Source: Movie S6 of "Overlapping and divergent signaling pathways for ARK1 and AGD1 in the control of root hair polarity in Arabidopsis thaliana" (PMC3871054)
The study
Root hairs are tubular outgrowths of single root epidermal cells that lengthen at their tip. The authors compare wild-type plants with mutants in two genes, ARK1 (a kinesin, a microtubule motor protein) and AGD1 (an ARF-GAP, a regulator of membrane trafficking), both already known to affect root hair shape. They use double mutants and live imaging of fluorescent markers.

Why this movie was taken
It is the wild-type reference for a set of movies of the vacuolar membrane (tonoplast); the companion movies show ark1 and agd1. The living seedling expresses GFP-TIP, a tonoplast intrinsic protein fused to GFP, shown here in greyscale (brighter means more GFP signal). There is one panel with one root hair, no drug treatment. Spinning-disc confocal optical sections, 63x water-immersion objective, one frame about every 1 s for about 2 min; the clock is at top right. No scale bar is printed on the movie.

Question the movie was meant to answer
How is the vacuolar membrane arranged in a wild-type root hair, and does that arrangement change over two minutes?

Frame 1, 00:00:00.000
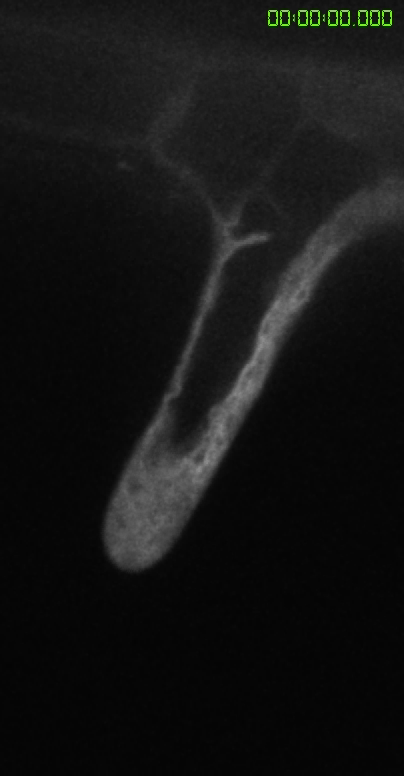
A root hair is a single epidermal cell that lengthens only at its dome. Secretory vesicles deliver wall and membrane there, while actin-myosin streaming carries organelles along the shank and turgor drives expansion. The large central vacuole supplies that turgor and fills volume cheaply, and it normally advances behind the tip as the hair grows. Its membrane, the tonoplast, is fluid and is pulled into folds and strands by the cytoplasm moving around it. This wild-type movie asks how that membrane is arranged and how much it changes in two minutes, as a baseline for ark1 and agd1.

The hair now looks like a short, probably still growing cell, with a dome full of cytoplasm and a dark vacuolar lumen that runs from the cell body down the shank and ends in a blunt point behind the dome. Cytoplasm lines the lumen unequally, as a thin layer along one flank and a thick, mottled one along the other, whose wavy inner edge marks the tonoplast. At the base, branched strands probably cross the vacuole. GFP-TIP fills the dome and thick layer rather than drawing only a sharp line, so it may include folded tonoplast, small vacuoles or fusion protein still in the ER; this frame cannot separate them. Small dark spots are probably organelles or tiny vacuoles. Growth and streaming cannot be judged yet.

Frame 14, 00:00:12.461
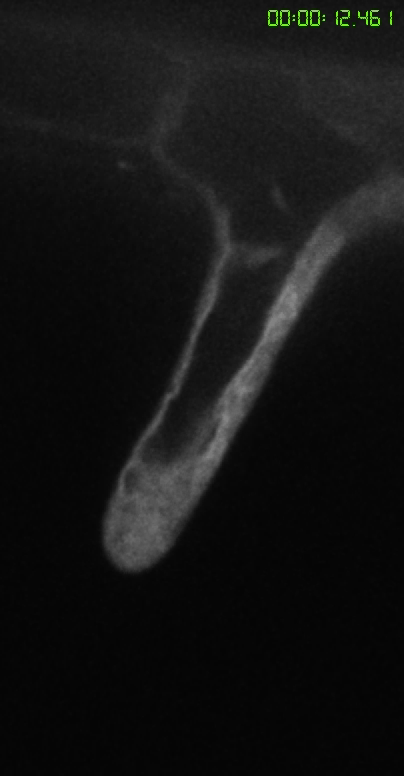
The tonoplast is remodelling within seconds while the cell outline barely changes, so cytoplasm and vacuole are trading space inside a nearly fixed volume. The vacuole's front has changed from a narrow wedge to a broader, blunter end as the cytoplasm behind the dome thinned along the thin-layered flank. On that same side, a small GFP-poor compartment has become distinct at the edge of the dome. Its GFP-TIP rim suggests a small vacuole or a finger of the main one, since one optical section could hide a connection.

At the base, the fine strand across the vacuole has faded to a short segment and the neck branch has become broader and more diffuse. They may have retracted or moved out of focus. Along the tipward half of the thick flank, the mottling next to the outer wall already drifts toward the dome, at roughly 0.05 hair widths per second. This is probably organelles and membrane carried by actin-myosin streaming. A dark cleft also appears near the vacuole front, where the tonoplast folds. One kink on the thin flank persists, so some sites may be anchored. The dome has moved by only about one-hundredth of a hair width, too little to call growth yet.

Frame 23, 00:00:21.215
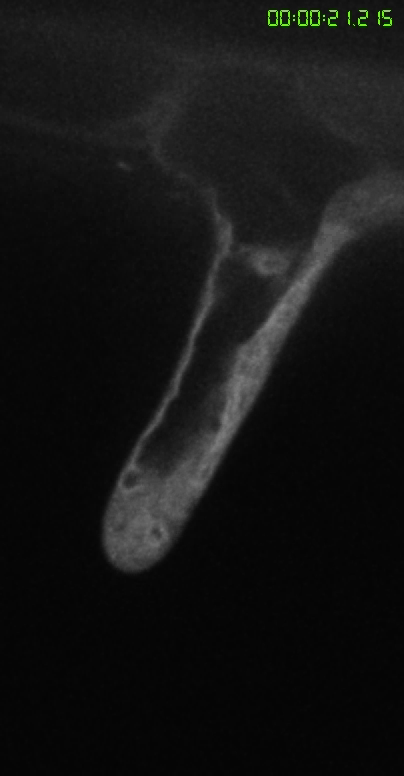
Cytoplasm in the thick flank is streaming in two opposed lanes, and the tonoplast bends around the inner one. By about 15 s, a pointed fold pushes into the vacuole at mid-shank. Over the next six seconds it becomes a broad shoulder that shifts toward the hair's base, while the layer between it and the neck thins. Beside the outer wall, nearer the dome, mottling still drifts tipward. This resembles the reverse-fountain streaming described in root hairs (PMC3953408), with material moving tipward along the cortex and back along the vacuole, probably on actin-myosin. A travelling membrane wave could also move the inner edge, but it would not explain the opposed drift by the wall.

At the neck, the cross-vacuole branch swells into a ring around a GFP-poor centre, probably a looped fold or small vacuole held in a strand. The compartment at the dome's edge blurs, then returns rounder and sharper, and a second rimmed one appears deeper in the dome from about 19 s. These favour small vacuoles within the dome cytoplasm, but drift into focus is as likely as new formation. The thin flank keeps its course, and the tip has advanced about one-fiftieth of a hair width since the start, a first sign of slow growth.

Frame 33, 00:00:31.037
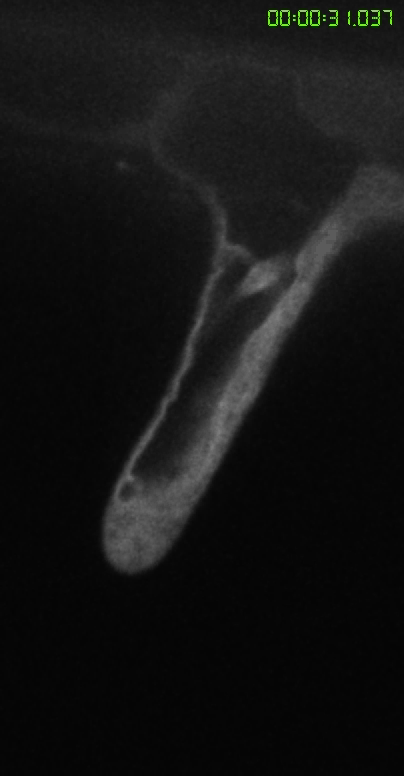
Cytoplasm keeps moving baseward along the vacuole-facing side of the thick flank, with the tonoplast yielding around it. The mid-shank shoulder flattens by about 24 s. From 26 s, a bulge lies nearer the neck and moves further baseward, reaching the neck by 31 s, where it ends in a notch beside the cross-vacuole strand. A gentler shoulder follows at mid-shank, so cytoplasm probably travels in successive masses driven by actin-myosin. The bulges cross about a tenth of a hair width per second, while mottling by the outer wall continues tipward at about half that speed. A membrane wave may still add to the inner movement.

At the neck, the ring loses its GFP-poor centre and becomes a compact spindle, tapering tipward and linked to the thin flank by a fine strand. This shape suggests cytoplasm gathered in a strand under tension, although the ring's centre may simply have left the optical section.

The deeper dome compartment fades by about 28 s, whereas the one at the dome's edge persists, shifting slightly tipward. The thin flank holds its course. The tip has now advanced about 0.03 hair widths, well beyond the drift of the root behind it, so the hair is probably growing.

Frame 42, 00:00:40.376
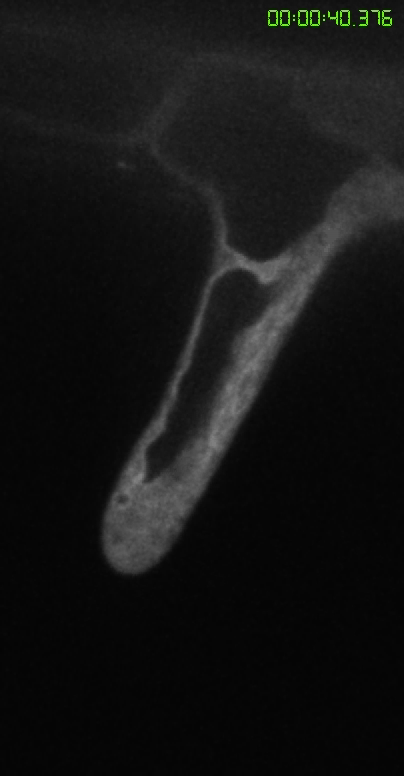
The tonoplast now forms a continuous cytoplasmic bridge across the neck, where earlier there was a broken strand. The spindle first loses its visible link to the thin flank and rounds up by 33 s, then shows a GFP-poor centre again by 35 s. It is probably a strand cut crosswise or a looped fold, perhaps like the bulbs of folded tonoplast that attach to strands in other Arabidopsis cells (PMC4411111). By 37 s an arched strand joins both flanks, so in this section the shank vacuole looks closed off from the cell body's. Real fission is unproven, since the lumens may connect above or below and the strand may have swung into focus.

One cytoplasmic bulge reaches the neck as the bridge meets the thick flank, and another follows baseward from mid-shank, again fitting actin-myosin transport.

Near the dome, a bright fold appears at 33–35 s and the thin flank then thickens, narrowing the vacuole's front to an off-centre point, so this flank is not fixed. Just before that, the front reaches its closest approach to the tip, little more than one hair width behind it. The dome-edge compartment shrinks to a small spot nearer the tip, by fusion, deformation or leaving focus. The tip has advanced about 0.05 hair widths, most of it since 25 s.

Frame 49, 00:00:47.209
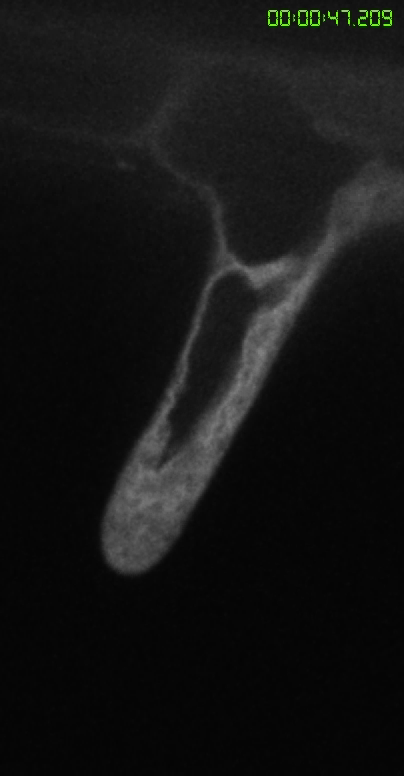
The tonoplast is folding hardest near the vacuole's front, where cytoplasm has taken over space along the formerly thin flank. That flank turns wavy by 42 s, and a lump then pushes into the lumen, leaving a bay on its tipward side. The bay looks nearly enclosed at about 45 s and has disappeared by 47 s, leaving a narrow wedge that ends about a quarter of a hair width farther from the tip. The bay may have pinched off, merged back or left the section. Slack membrane buckling as cytoplasm gathers is a plausible cause. Mottling along the opposite outer wall is still moving tipward, so streaming probably delivers cytoplasm to this region.

On the thick flank's inner side, another bulge moves baseward and steepens into a shoulder below the neck, while the layer beside the neck thins, again consistent with actin-myosin transport. There the bridge has largely separated from the flank across a dim gap, which weakens the idea of a lasting partition, although faint membrane may still span it.

The dome-edge compartment becomes a bright-rimmed, angular spot, then fades by collapse or defocus. The tip has advanced about 0.06 hair widths since the start, so the membrane is moving far faster than the cell grows.

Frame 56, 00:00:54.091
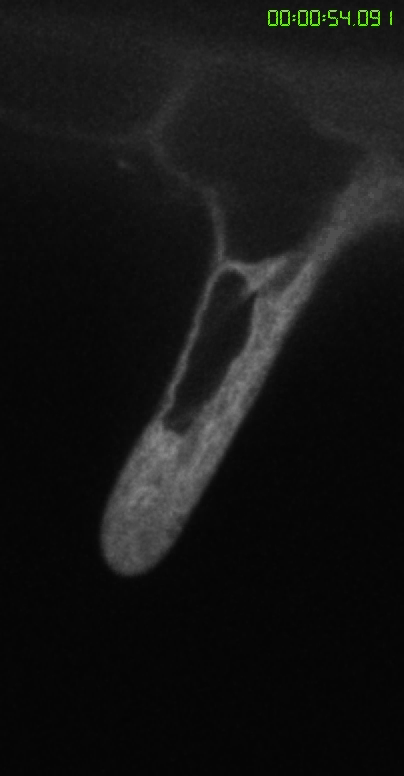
The vacuole's front is retreating from the dome as cytoplasm closes off its narrow end. At about 48 s the wedge becomes a slit, and by 49 s a band of cytoplasm separates that slit from the main lumen. By 51 s the slit is gone, the front is blunt and about two hair widths behind the tip, and a GFP-TIP-rich patch sits just tipward of it, persisting to 54 s. Collapsed, folded tonoplast would explain that patch. The slit may have been a pinched-off vacuole or a finger still connected outside the section, so fission remains unproven. Mottling beside the thick flank's outer wall keeps drifting tipward, which may help fill the space.

The neighbouring thin flank becomes smoother and thinner, as if its gathered cytoplasm had moved tipward or out of focus. On the thick flank's inner side, the shoulder advances baseward while a lobe of the neck bridge extends to meet it, nearly closing the shank lumen again by 54 s. Contact there is therefore intermittent, probably depending on passing cytoplasm. Curved bright folds also appear within the dome. The tip has advanced about 0.07 hair widths since the start, so the front is retreating in a cell that is probably growing.

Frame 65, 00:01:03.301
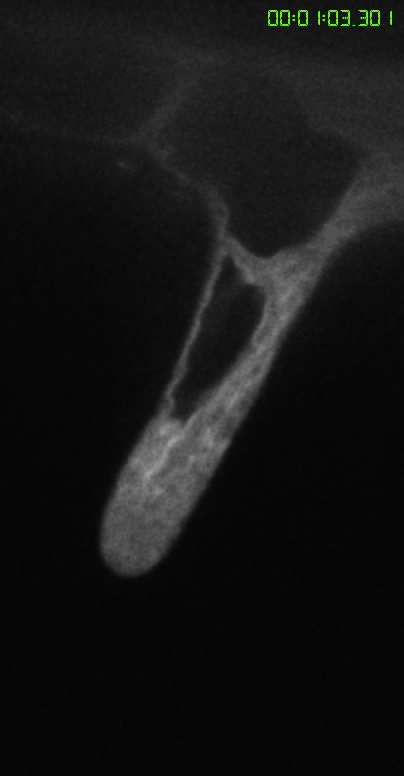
Cytoplasm arriving along the inner side of the thick flank has merged with the neck bridge, turning an intermittent contact into a broad junction. The bridge lobe meets the flank by about 55 s, the remaining notch on the cell-body side fills by 59–60 s, and the junction then holds to 63 s. Meanwhile the flank just below the neck thins and the lumen widens there, as expected if the earlier shoulder fed the bridge by actin-myosin transport. The bridge's thin-flank attachment also slides baseward, and its cell-body edge settles into a smooth curve, suggesting membrane under tension. The shank lumen looks closed in this section, but continuity above or below remains possible.

At the vacuole's front, cytoplasm narrows the lumen to a wedge, while mottling by the outer wall of the thick flank still streams toward the dome. From about 57 s, a long GFP-TIP-rich fold runs tipward from near that front into the dome and persists. This strengthens the idea of collapsed, closely stacked tonoplast, although an ER-rich strand could look similar. The tip has gained almost nothing since 54 s, so growth has slowed, though it remains about 0.07 hair widths ahead of where it began.

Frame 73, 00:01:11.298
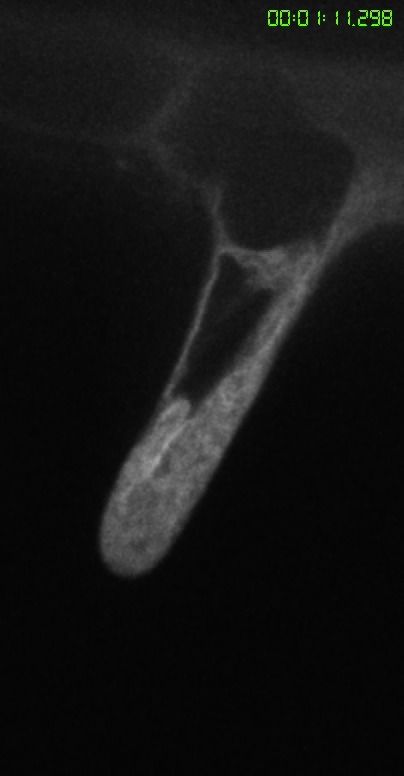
Two cytoplasmic masses are now pressing the vacuole's front into a narrow cleft, about 2.4 hair widths behind the tip. From about 68 s, cytoplasm beside the thin flank gathers into a rounded lobe, rimmed by GFP-TIP, which pushes baseward into the lumen by 71 s. The long GFP-TIP-rich fold runs from the cleft between this lobe and the thick flank into the dome. That continuity favours two tonoplast sheets pressed together, probably a flattened vacuolar finger, over an ER-rich strand, though one section cannot show whether it still holds a thin lumen. The thin flank loses its kinks and straightens, perhaps as slack membrane is drawn into the lobe.

At the neck, the junction persists but loosens: its tipward edge turns ragged and GFP-poor gaps open inside it, as if it were a mesh of strands and folds. A faint oblique line also crosses the shank lumen from this junction toward the thin flank, probably a strand or sheet mostly outside the section. The adjoining thick flank straightens while cytoplasm thickens farther tipward, consistent with another streaming mass. The tip has again advanced little, in keeping with the unsteady growth rates reported for Arabidopsis root hairs (PMC3792037).

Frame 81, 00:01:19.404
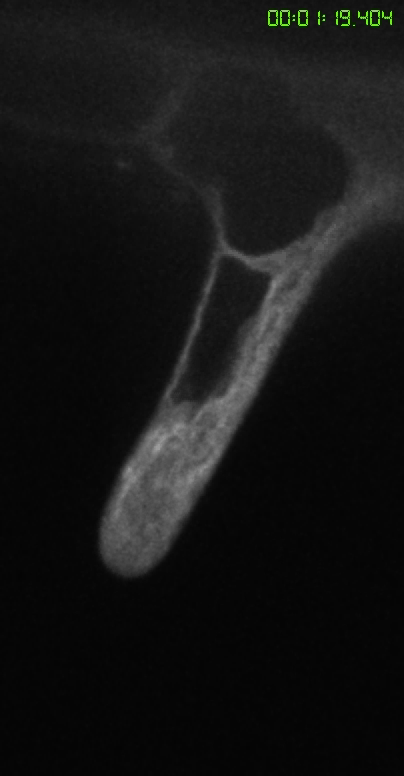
The cytoplasm gathered at the neck is draining baseward, stretching the loose junction into a clean strand. The ragged mesh thins from about 74 s, and by 77 s the bridge is a smooth strand spanning both flanks. By 77–79 s, cytoplasm thickens beyond the neck on the thick-flank side and begins to bulge into the cell body's vacuole, so the mass has probably passed through on actin-myosin streaming. Another shoulder follows at mid-shank by 79 s. GFP-poor streaks now run lengthwise within the thick layer, possibly narrow vacuolar tubules or folds drawn out where its tipward outer lane and baseward inner lane shear past each other.

At the vacuole's front, the rounded lobe breaks up and the cleft deepens briefly at 75–77 s, still leading into the long GFP-TIP-rich fold, which has reached farther into the dome. This supports a flattened vacuolar finger. The cleft then closes, the fold breaks into shorter, curved pieces by 79 s, and the front becomes broad and blunt; the finger may have crumpled or left the section. The tip has advanced about 0.085 hair widths since the start, slightly faster again than in the preceding interval.

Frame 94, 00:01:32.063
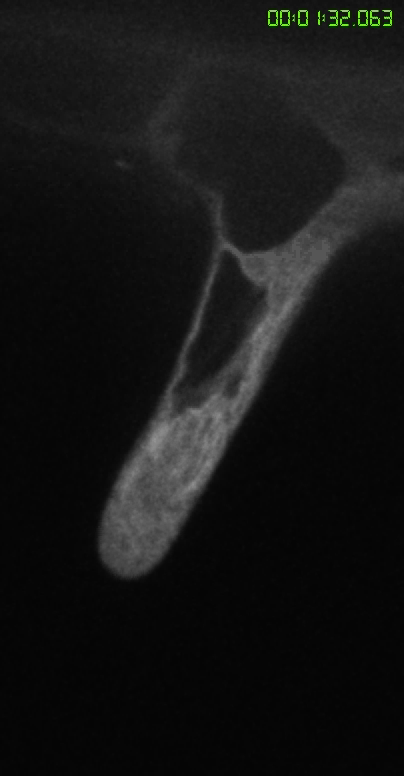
Another mass of cytoplasm has travelled baseward along the inner side of the thick flank and loaded the neck bridge, repeating the cycle seen at about 55–63 s. Its shoulder reaches the bridge by about 83 s and merges by 85 s. From 88 s the thick-flank half of the bridge swells into a wedge that bulges into the shank lumen, while the thin-flank half stays a narrow strand. The mid-shank layer thins behind it, and the earlier bulge into the cell body's vacuole flattens. This recurrence supports actin-myosin transport in pulses, with the neck probably acting as a temporary bottleneck.

At the vacuole's front, now about 2.6 hair widths behind the tip, a faint GFP-TIP haze grows from about 85 s and by 92 s becomes an oblique band between the flanks, with a GFP-poor pocket tipward of it. A tonoplast sheet tilted to the section would look this dim, so the pocket may be partly partitioned rather than separate. Lengthwise folds persist in the dome, and mottling beside the thick flank's outer wall still drifts toward it. The tip has advanced about a tenth of a hair width since the start, so the vacuole has fallen back while the cell probably grew.

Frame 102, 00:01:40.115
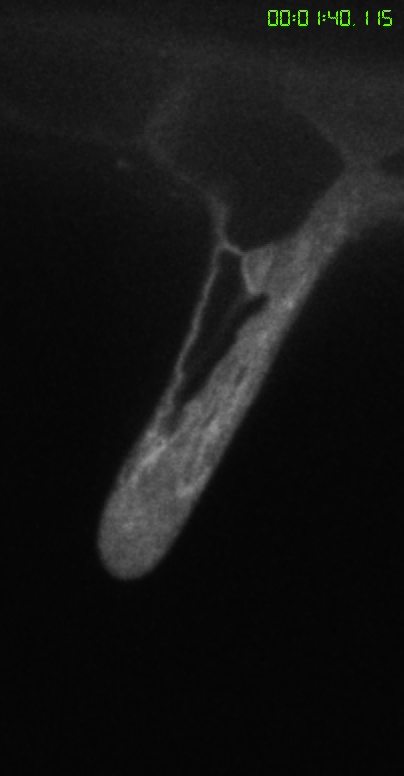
The thick layer is swelling with cytoplasm, and the shank vacuole is being squeezed into a slender wedge against the thin flank. From about 96 s a shoulder swells beside the vacuole's front and its inner edge spreads baseward, nearly reaching the neck by 100 s, again consistent with pulsed actin-myosin transport. Beside the outer wall, mottling moves the opposite way, toward the dome, so the layer is exchanging material in both directions. The thin flank becomes wavier, as slack tonoplast would. At the neck, the wedge of cytoplasm becomes a GFP-TIP-rimmed lobe, and a cleft opens between it and the arriving shoulder, so membrane still separates the two masses.

The oblique band clears by about 96 s, leaving its tipward pocket open to the main lumen; this argues against a lasting partition. The front thereby begins to reach tipward again as a narrow point. Beside it, a GFP-poor gap lengthens into a slot and is enclosed within the thick layer by 97 s, which strengthens the idea that the lengthwise streaks are vacuolar tubules or infoldings. Meanwhile, the GFP-TIP-rich patch at the front loops and then stretches into a fold running into the dome, resembling the earlier fold that suggested a flattened finger. The tip has advanced about 0.12 hair widths since the start.

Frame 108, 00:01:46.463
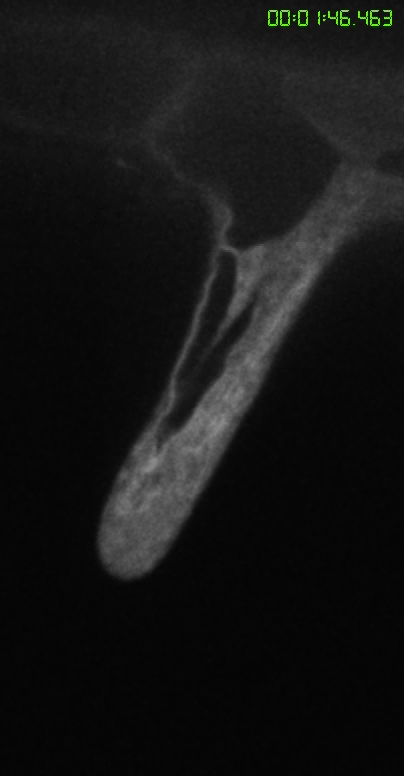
The neck lobe is being drawn out tipward into a transvacuolar strand, so the shank vacuole is now split lengthwise in this section. A faint line already crossed the lumen at 100 s, on a course like that of the faint line at 64–74 s. From about 103 s the blunt lobe tapers into it, and by 105 s a pointed process continues as a thin strand slanting toward the thin flank, fading near that flank. Cytoplasm may be entering a pre-existing strand or sheet edge along actin, or passing flow may be stretching the lobe. A tilted sheet would look similar, so the two lumens probably still connect.

The cleft beside the lobe narrows but stays open, so the arriving mass slides past rather than fully merging. The thick layer's shoulder flattens by about 103 s, its enclosed slot disappears, and the lumen then reopens near the front, reaching tipward as a sharp wedge to within about 1.8 hair widths of the tip. The long GFP-TIP-rich fold there shrinks to a patch at the wedge's point, consistent with a flattened finger reopening, though defocus could contribute. The tip stands about 0.12 hair widths ahead of its starting position.

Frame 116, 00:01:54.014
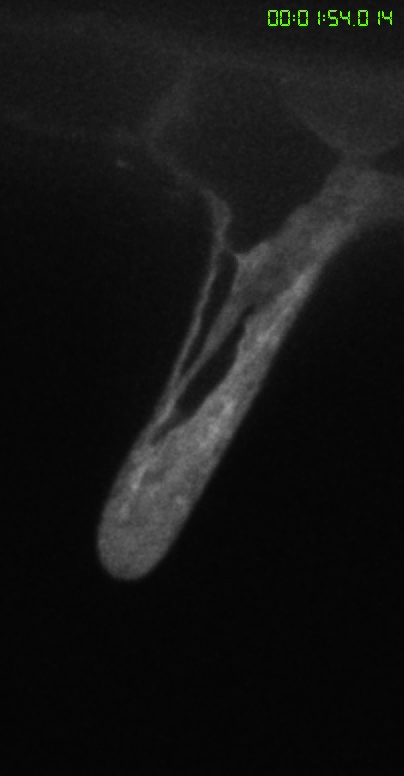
The transvacuolar strand now carries a swelling tipward and has anchored on the thin flank. The swelling appears along the strand at about 109 s, slides toward the thin flank and meets it by 111 s. The strand then becomes continuous and thicker, and its junction with that flank shifts tipward by 113–114 s. The swelling is probably a packet of cytoplasm or an organelle hauled along actin by myosin, though a ripple in a tonoplast sheet could look similar. The strand is at most an added tipward path, because mottling beside the outer wall of the thick flank has drifted tipward throughout. Its direction is also unexpected for simple reverse-fountain streaming, where transvacuolar strands should carry material baseward.

On the thick flank's inner side, another shoulder steepens at mid-shank by 113 s and narrows the cleft beside the strand, while cytoplasm beyond the neck bulges into the cell body's vacuole, repeating the earlier pulses. Within the neck cytoplasm, a smoother, GFP-poorer zone opens beside the strand's origin; it could be vacuole tilted below the section or the edge of the nucleus. The GFP-TIP-rich fold lengthens into the dome again, so the probable flattened finger did not simply reopen for good. The tip has advanced about 0.13 hair widths since the start.

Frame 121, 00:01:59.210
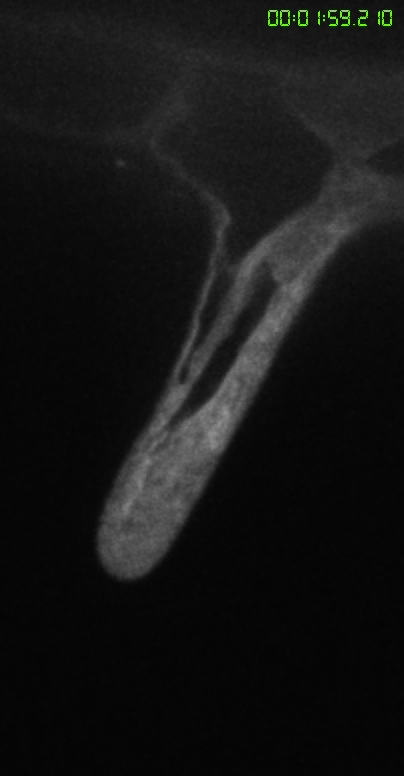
Cytoplasm is flowing both ways around the shank vacuole, and the transvacuolar strand is becoming a broad channel. From about 115 s it thickens from the neck lobe tipward, with an uneven swelling nearing the thin flank by 118 s and the strand wide along most of its length by 119 s. This fits an added tipward path driven by actin-myosin, although a sheet tilting through the section could also look wider. Between strand and thin flank, the lumen narrows to a slot. The slot's link at the neck shifts tipward and fades, so it may be opening toward the cell body's vacuole.

On the thick flank, the two lanes persist: mottling by the outer wall drifts tipward, while the inner shoulder moves baseward as a blunt step, curls into a knob by 118 s and joins the neck cytoplasm by 119 s. There the GFP-poorer zone ends in a rounded front against the lumen. It could be the nucleus, which follows the tip of growing Arabidopsis hairs (PMC13596882), but no nucleolus shows.

The dome fold persists. Over two minutes, this wild-type tonoplast has reshaped continually while the tip advanced about 0.13 hair widths, probably slow growth; lasting vacuole fission or fusion remains unproven.

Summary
A root hair grows at its dome while its vacuole fills the shank and supplies turgor. Here cytoplasm moved in two opposed lanes along the thick flank. Beside the outer wall, in the tipward half of the hair, mottling drifted toward the dome throughout, at about 0.05–0.09 hair widths per second. Along the vacuole's edge, bulges travelled baseward, often faster, and the fluid tonoplast yielded to them. This matches the reverse-fountain pattern known in root hairs (PMC3953408) and is probably driven by actin-myosin. An open lumen ran from cell body to shank at 0 s. The bulges loaded the neck at about 31, 40, 55–63, 83–92 and 118 s. A bridge crossed the neck by 37–40 s, partly detached by 47 s, became broad by 63 s and thinned by 77 s. From 103 s a strand extended tipward, carried a swelling at 109–111 s and widened by 119 s, splitting the shank lumen lengthwise in this section.

The tip advanced about 0.13 hair widths in two minutes, well beyond the drift of the root, so the hair was probably growing slowly. It moved least between about 54 and 71 s. If the hair is about 10 µm wide, this is roughly 0.7 µm per minute, within the 0.2–1.6 µm per minute of actively growing hairs in another study (PMC3792037).

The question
The movie answers clearly that the arrangement changes, and partly how it is organised. Tonoplast outlines a large shank vacuole and crosses it in strands. GFP-TIP also fills the dome and thick layer, where folds, small vacuoles and ER cannot be separated. The sequence 0, 40, 63, 100 and 119 s shows an open lumen, a neck bridge, a broad junction with a dome fold, a narrow wedge and a lengthwise strand. Change occurs within seconds. One optical section cannot establish connectivity, fission or fusion. The companion ark1 and agd1 hairs also show crossing strands and compartments that change over two minutes, so remodelling itself is not special to wild type. One hair per genotype cannot show what ARK1 or AGD1 contributes.

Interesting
1. Vacuole position was uncoupled from growth over minutes. The front lay about 1.7 hair widths behind the tip at 0 s, 1.2 at 36 s, 2.6 at 90 s, 1.8 at 108 s and 2.1 at 119 s, while the tip advanced. I am fairly sure of this in the section; focus could contribute. Actin may hold the vacuole back, since large vacuoles approached the tip within 1.5 minutes of latrunculin B in other hairs (PMC3792037). Repeating that with this marker, in z-stacks with a plasma membrane marker, would test it.

2. The two lanes show that the thick flank itself carries tipward traffic, so the late strand is not needed as the return path. I am confident of the opposed movement and moderately confident of the baseward pulses. What moves is unknown. Imaging labelled actin and organelles with the tonoplast, including in myosin XI mutants, would identify it.

3. GFP-TIP-rich folds repeatedly extend from the vacuole's front into the dome (57–77 s and from about 100 s). They may be flattened vacuolar fingers that store membrane for rapid volume changes. Confidence is low to moderate, as ER could look similar. An ER marker, a luminal vacuole dye and electron tomography would distinguish them; photobleaching would test continuity.

